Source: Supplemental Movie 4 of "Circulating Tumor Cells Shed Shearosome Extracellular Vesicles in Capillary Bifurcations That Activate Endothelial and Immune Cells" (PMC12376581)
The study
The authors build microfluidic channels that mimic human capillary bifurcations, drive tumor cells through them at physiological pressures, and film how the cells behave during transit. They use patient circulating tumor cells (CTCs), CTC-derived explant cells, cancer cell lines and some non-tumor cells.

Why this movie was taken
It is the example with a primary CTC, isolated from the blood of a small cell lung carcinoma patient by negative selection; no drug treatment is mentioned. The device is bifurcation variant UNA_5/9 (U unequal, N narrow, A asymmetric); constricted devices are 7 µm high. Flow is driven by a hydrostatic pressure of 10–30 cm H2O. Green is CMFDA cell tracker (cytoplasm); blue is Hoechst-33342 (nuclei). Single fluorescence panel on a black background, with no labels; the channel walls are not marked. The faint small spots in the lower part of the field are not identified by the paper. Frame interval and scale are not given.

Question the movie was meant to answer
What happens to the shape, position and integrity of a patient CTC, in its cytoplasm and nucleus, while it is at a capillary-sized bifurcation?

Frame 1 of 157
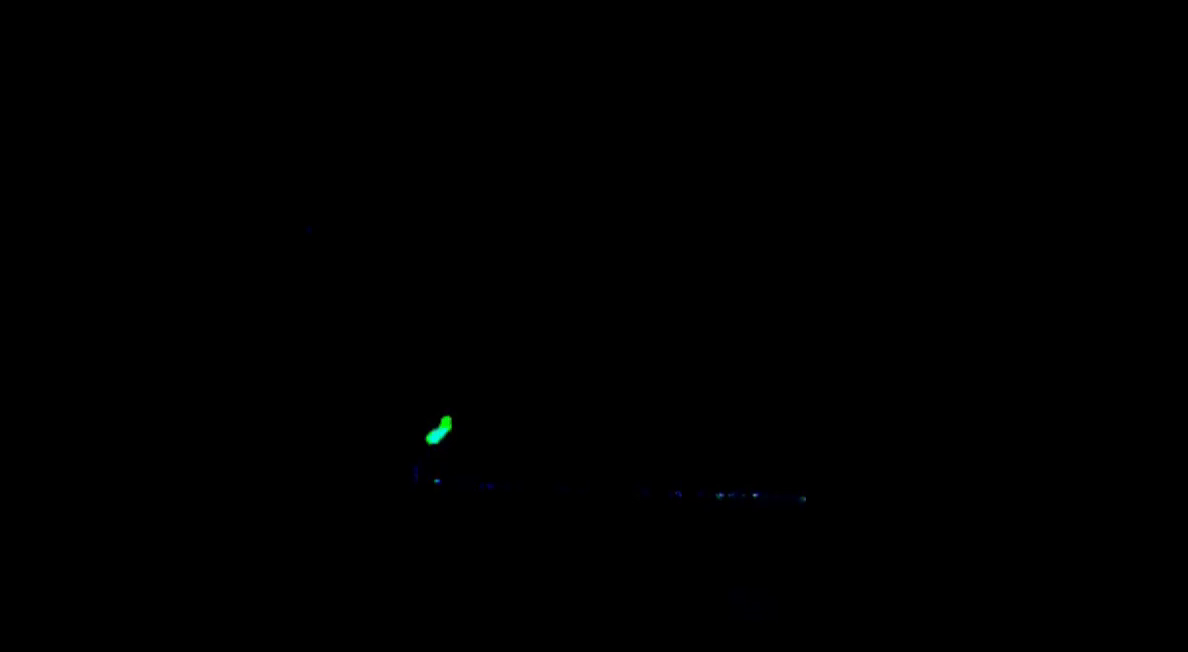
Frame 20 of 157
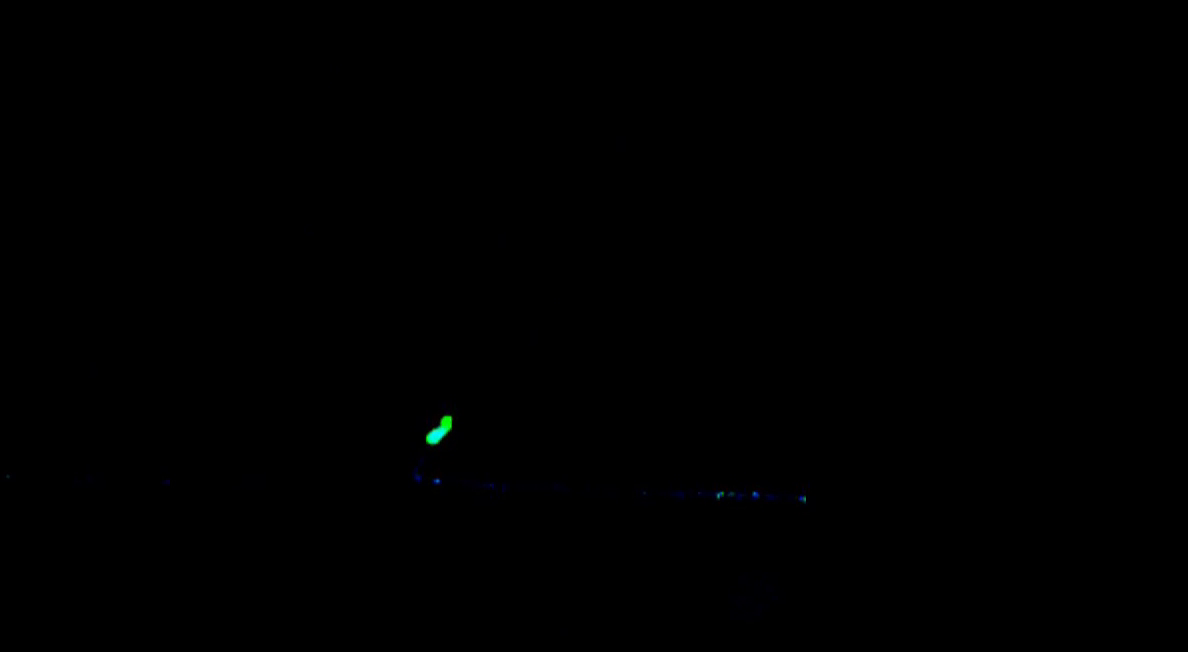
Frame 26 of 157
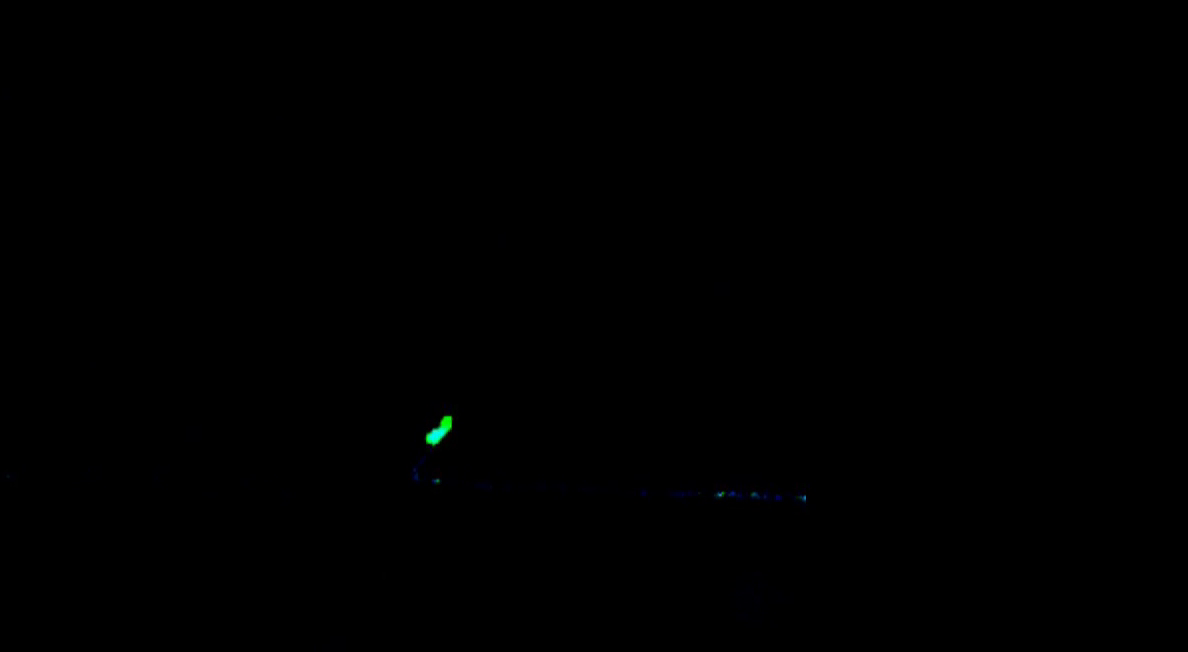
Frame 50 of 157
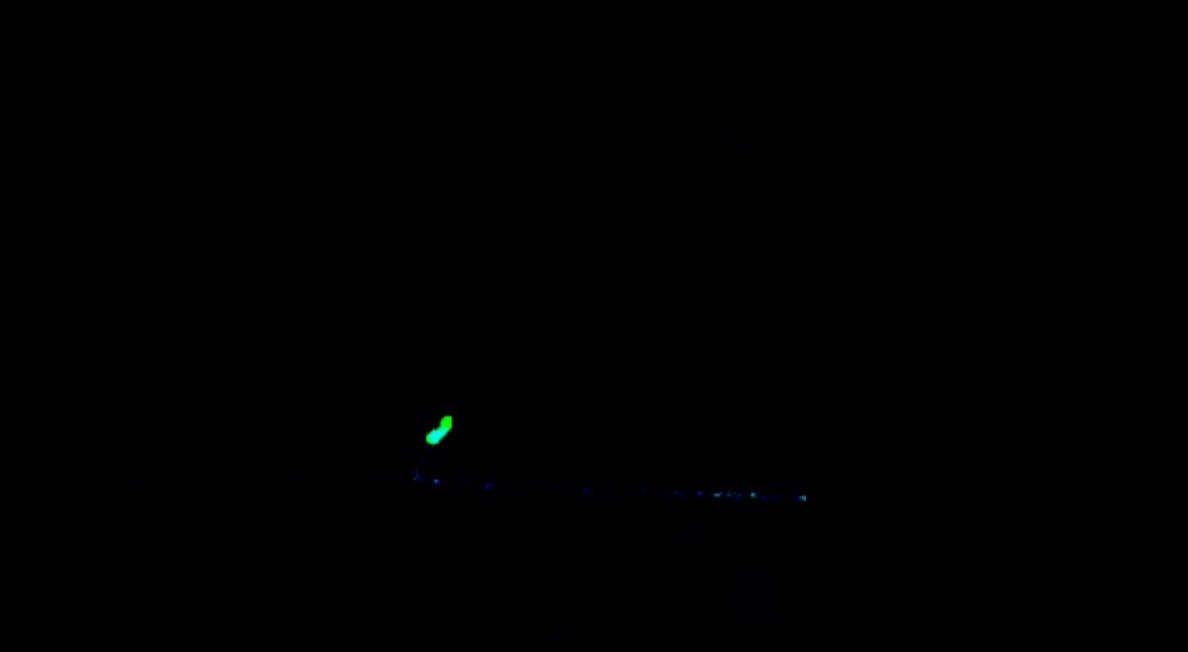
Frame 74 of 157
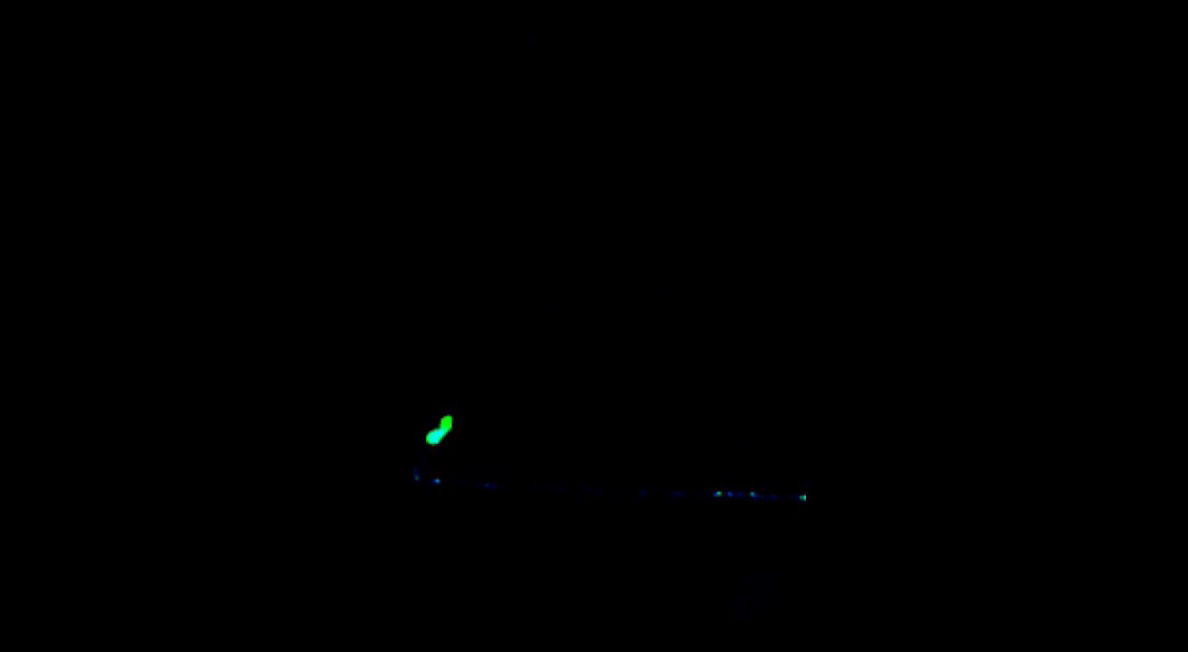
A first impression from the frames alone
Delayed failure: long stable hold, slow tip creep, then abrupt break. Frames: posture is unchanged to about 74, a small tip extension persists from about 83 to 98, a neck is clear at 105, and a gap is present at 110. Established knowledge: cortex and membrane-cortex attachments can weaken under sustained load. Inference: the cell may have a delayed yield point rather than an immediate strength limit. A pressure change during the movie would look the same.

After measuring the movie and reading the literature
Trapped tumour cell waits, stretches, then breaks
In one filmed patient tumour cell, a stuck cell shows almost no movement at its tip for a dozen pictures, then its tip moves out faster and faster and about a fifth of its green cytoplasm breaks off, but nothing recorded tells us why it waited.

The tests that the delayed-failure idea needs cannot be run here: there is no pressure record, no true time, no visible wall, and no marker or perturbation of cortex, myosin or ezrin linkage. The cause of the wait is untested. The one test that could be run, for a separate onset, came out mixed.

What is seen, in 1 event in 1 patient CTC: the file repeats pictures, so 157 frames are about 26 exposures. From frame 14 to 62 the tip edge moves 0.003 +/- 0.007 px per exposure. From 74 to 98 it advances about 2 px in total, unevenly. At 105 the lobe is bent and thinner, about 9 px instead of 12, and at 110 the fragment is free. About 20% of green leaves. The rear stays in place before and after, so the front is stretched while the cell is pinned, and this movie does not itself show easier transit after shedding.

Is there a hold that ends at a distinct moment? Fits ending at frame 98 favour a hold and then a ramp, though at one threshold a step does as well. Fits that include 105 favour a smooth exponential at all three thresholds, with a time constant of 1.4-2.5 exposures. The still phase may therefore be the undetectable start of one accelerating process. Small early changes also count against perfect stillness.

Does it repeat? A flat hold was seen in 0 of 2 sister single-cell events with trackable history. In S3 the arm narrows from 11.5 to 5 px from the first frame while its tip slows. In S7 the tip creeps about 5 px before tearing. Final separation within one interval occurred in both, which only means faster than the camera. The S5 cluster extends, pauses, then accelerates.

My explanation is flow-driven stretching and necking of a lobe whose rear is wedged. A wall feature, a pressure change or slow cortical weakening remain possible.

The source reports shedding as mechanical, with longer residence of shedding cells and more shedding at higher pressure. Fig. S4B plots shedding times for MDA-MB 231; I read its legend but could not display it. I found no kinetics within an event in the passages read. The nearest paper opened, PMC4761988, reports pauses, accelerations and a brief acceleration before rupture in anchored megakaryocytes under flow. PMC4997318 shows quiescence, creep and local failure in bacterial streamers. What remains new is one patient CTC showing a known kind of behaviour.

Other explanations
1. Delayed yield by slow weakening of cortex or attachment (about 10%): for, the near-still phase; against, 0 of 2 sister events show it and a smooth acceleration fits the whole approach. No molecular test.
2. Tip rounds a wall feature into faster flow (about 15%): for, the lobe is kinked and the tip turns right from 81. Walls unmarked. S5's late acceleration comes as the cluster shifts at the junction.
3. Pressure step or cleared branch (about 10%): a single step fits as well as a ramp at one threshold. Spots in the other branch are mostly stationary and cannot report flow; a visible inlet event at frame 20 precedes the advance by about nine exposures. Not excluded.
4. Artefact: rejected for the break; compression may shape the 2 px creep.
5. Whole-cell sliding: rejected.
6. Active blebbing: untested.

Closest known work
Nearest: PMC4761988 (opened, passages). Anchored megakaryocytes under flow elongate with constant slopes, pauses and accelerations; 'ruptures are usually preceded by a brief acceleration'. Same pattern; differs in cell type, pillar adhesion and time scale. What is left as new: one patient CTC in a capillary bifurcation.
PMC4997318 (opened, passages): bacterial streamers in steady flow show quiescence, creep and localised failure by necking. Same sequence, different material.
PMC12376581 (source, opened): same event; shedding and residence times, not kinetics within an event.
PMC11042361 (preprint, opened, passages): same residence result.
PMC13197843 (opened, passages): dissociation time of cell clusters at bifurcations, unchanged by cytochalasin D; concerns cell-cell separation.

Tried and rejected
Discrete onset: favoured by fits ending at 98, not by fits including 105; dropped as a claim.
Steady creep at one rate: fits worse than hinge in every window.
Whole-cell sliding: rejected.
Neck width on a fixed axis: shows no change even at 105 because the tip bends; the local-width map does.
Lower-channel spots as flow tracers: unusable.
One crop missed the cell, replaced in a check. The supplement figure could not be shown.

